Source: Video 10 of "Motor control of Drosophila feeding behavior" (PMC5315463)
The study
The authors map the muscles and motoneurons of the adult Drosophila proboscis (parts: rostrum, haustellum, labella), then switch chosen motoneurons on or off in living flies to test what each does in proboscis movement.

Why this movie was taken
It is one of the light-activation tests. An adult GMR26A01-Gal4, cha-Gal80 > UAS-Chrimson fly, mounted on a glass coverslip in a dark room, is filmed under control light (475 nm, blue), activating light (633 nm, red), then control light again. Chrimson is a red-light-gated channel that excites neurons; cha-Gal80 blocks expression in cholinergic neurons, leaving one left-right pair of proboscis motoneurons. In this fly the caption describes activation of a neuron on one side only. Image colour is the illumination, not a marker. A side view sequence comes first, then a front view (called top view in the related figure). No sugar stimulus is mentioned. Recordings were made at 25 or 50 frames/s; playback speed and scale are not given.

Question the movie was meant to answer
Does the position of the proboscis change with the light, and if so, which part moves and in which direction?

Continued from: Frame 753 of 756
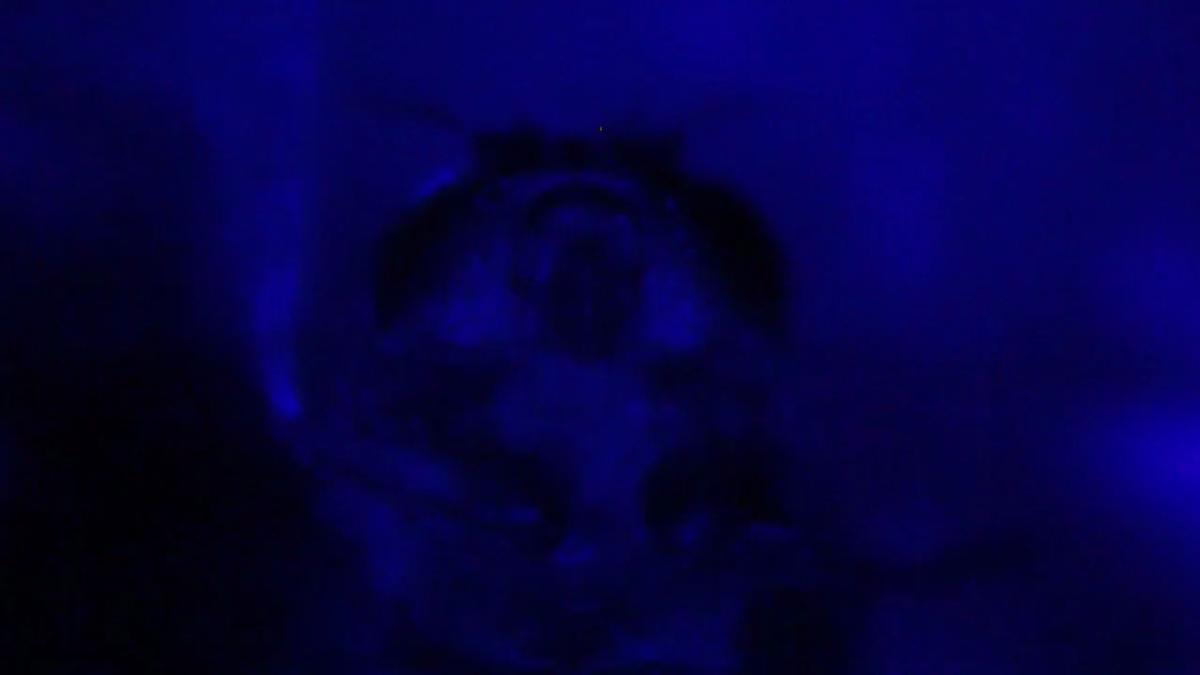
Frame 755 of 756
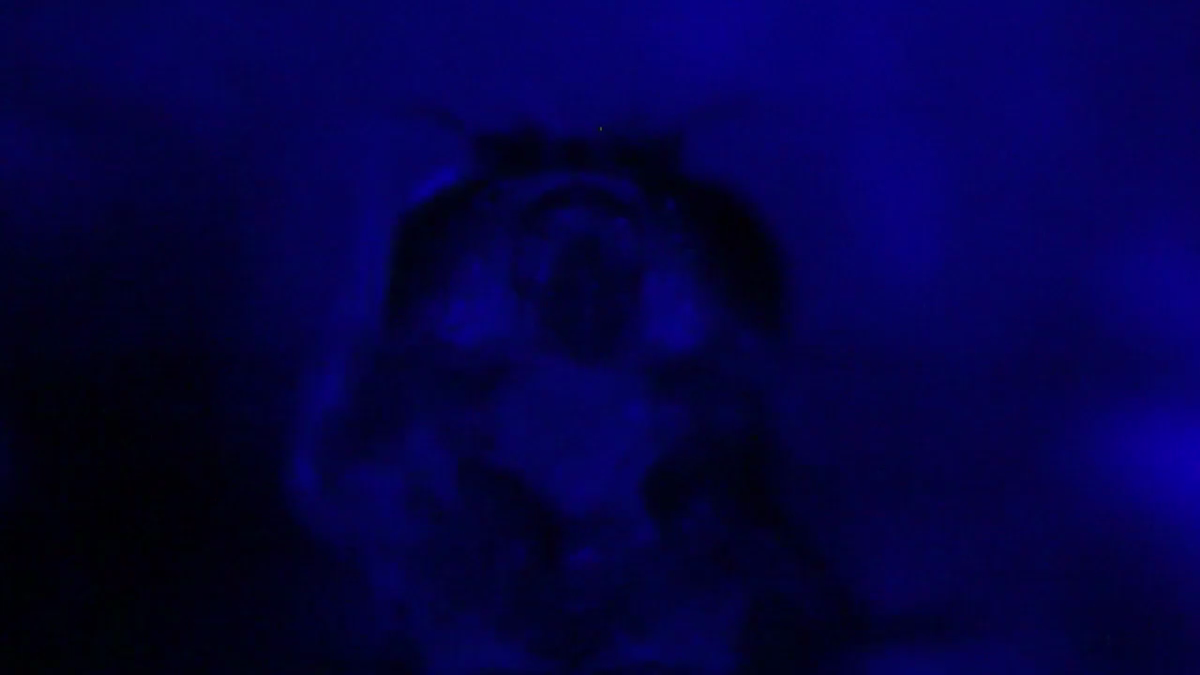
The fly ends the movie with its proboscis folded under control light, while its forelegs are still being driven hard. Within two frames, the foreleg opposite the earlier lean swings inward from beside the head until its distal part overlaps the edge of the eye, and its bend shifts toward the thorax. The other foreleg drops from a nearly level outward reach to a steeper angle. Leg motoneurons in the thoracic ganglia are probably flexing and repositioning several joints together, as in the earlier struggling.

The dark-centred oval between the eyes neither lengthens nor shifts, even with one limb moving against or across the head. The targeted proboscis motoneuron therefore still gives no visible output without red drive. This adds only slightly to the case that one-sided, light-driven muscle pull, rather than leg contact, caused the protraction and sideways swing. Dim light could hide a slight twist, and the side of the active muscle remains unresolved.

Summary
A proboscis motoneuron turns its firing into muscle pull, and the balance between protractors, retractors and left-right partners sets the organ's posture. Frame numbers give the timing because playback speed is unknown.

In side view, the fly kept its proboscis folded under control light while its forelegs struggled (frames 1-99). Red light, on by frame 101, should depolarize the Chrimson-expressing motoneuron. The rostrum began to move by about frame 107 and peaked near 129, and the haustellum opened partway. The posture then wavered: tip advance fell to about 40% of the peak near 219, returned almost to the peak at 239, and stayed at about 40-70% from 245 to 297. The organ folded within about 6-14 frames of the switch to control light at frame 299.

In front view, the organ stayed centred until red light at frame 527. It tilted toward one eye from about 16-20 frames later, its end passed the rear margin of the head by about frame 607, and it stayed deflected through frame 653. Red light faded over frames 655-657; the organ was back between the eyes within another 16 frames and stayed folded to frame 755. Unbalanced pull from one side probably explains the lean.

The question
Yes: proboscis position changes with the light. The rostrum is the part most clearly moved; it swings forward in side view (from 107, peak near 129, partly out to 297, folded by about 313), and the haustellum opens partway at times (near 131, 145 and 179-203). In front view the whole organ leans to one side (from about 543, held at 653, recentred by 673), as expected from one-sided drive.

The movie answers the question partly. Light dependence and sideways direction are well supported, but each view has one cycle, the side-view protraction wavered, and no control fly lacking Chrimson is shown. In the study's other side-view recording of this genotype (Video 9), the rostrum also comes out under red light and is out in every later red frame sampled. The frames cannot show which neuron fired or whether its muscle lies on the lean side.

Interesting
1. The organ retreated and re-extended repeatedly under continuous red light (129-297), with smaller excursions late. The fly's retractors may oppose the driven muscle; foreleg segments lie against or under the tip at several folding steps, and drive may also decline. Confidence is high for the movement, low for the cause. Filming with the forelegs removed, silencing retractor motoneurons, or recording from the driven muscle would separate these.

2. In front view the lean took about 80 frames to carry the tip past the head margin, but was undone within about 16 frames of losing red light. In side view, extension took about 24-28 frames and folding at most about 14. Slow force build-up against antagonists, followed by elastic recoil or active retraction, could explain the asymmetry. Confidence is moderate for the timing, low for the mechanism. High-speed infrared filming with muscle recording, with and without retractor activity, would test it.

3. The haustellum opened and refolded while the palps stayed exposed, so it can move while the rostrum stays out. In other flies, driving the rostrum protractor's motoneuron also extends the haustellum, perhaps by mechanical coupling or a follow-on movement (PMC7316511). Here the opening was partial and brief, so this motoneuron probably does not hold the whole extension sequence. Confidence is moderate. Joint-angle tracking, compared with sugar-evoked extension in the same fly, would test this.

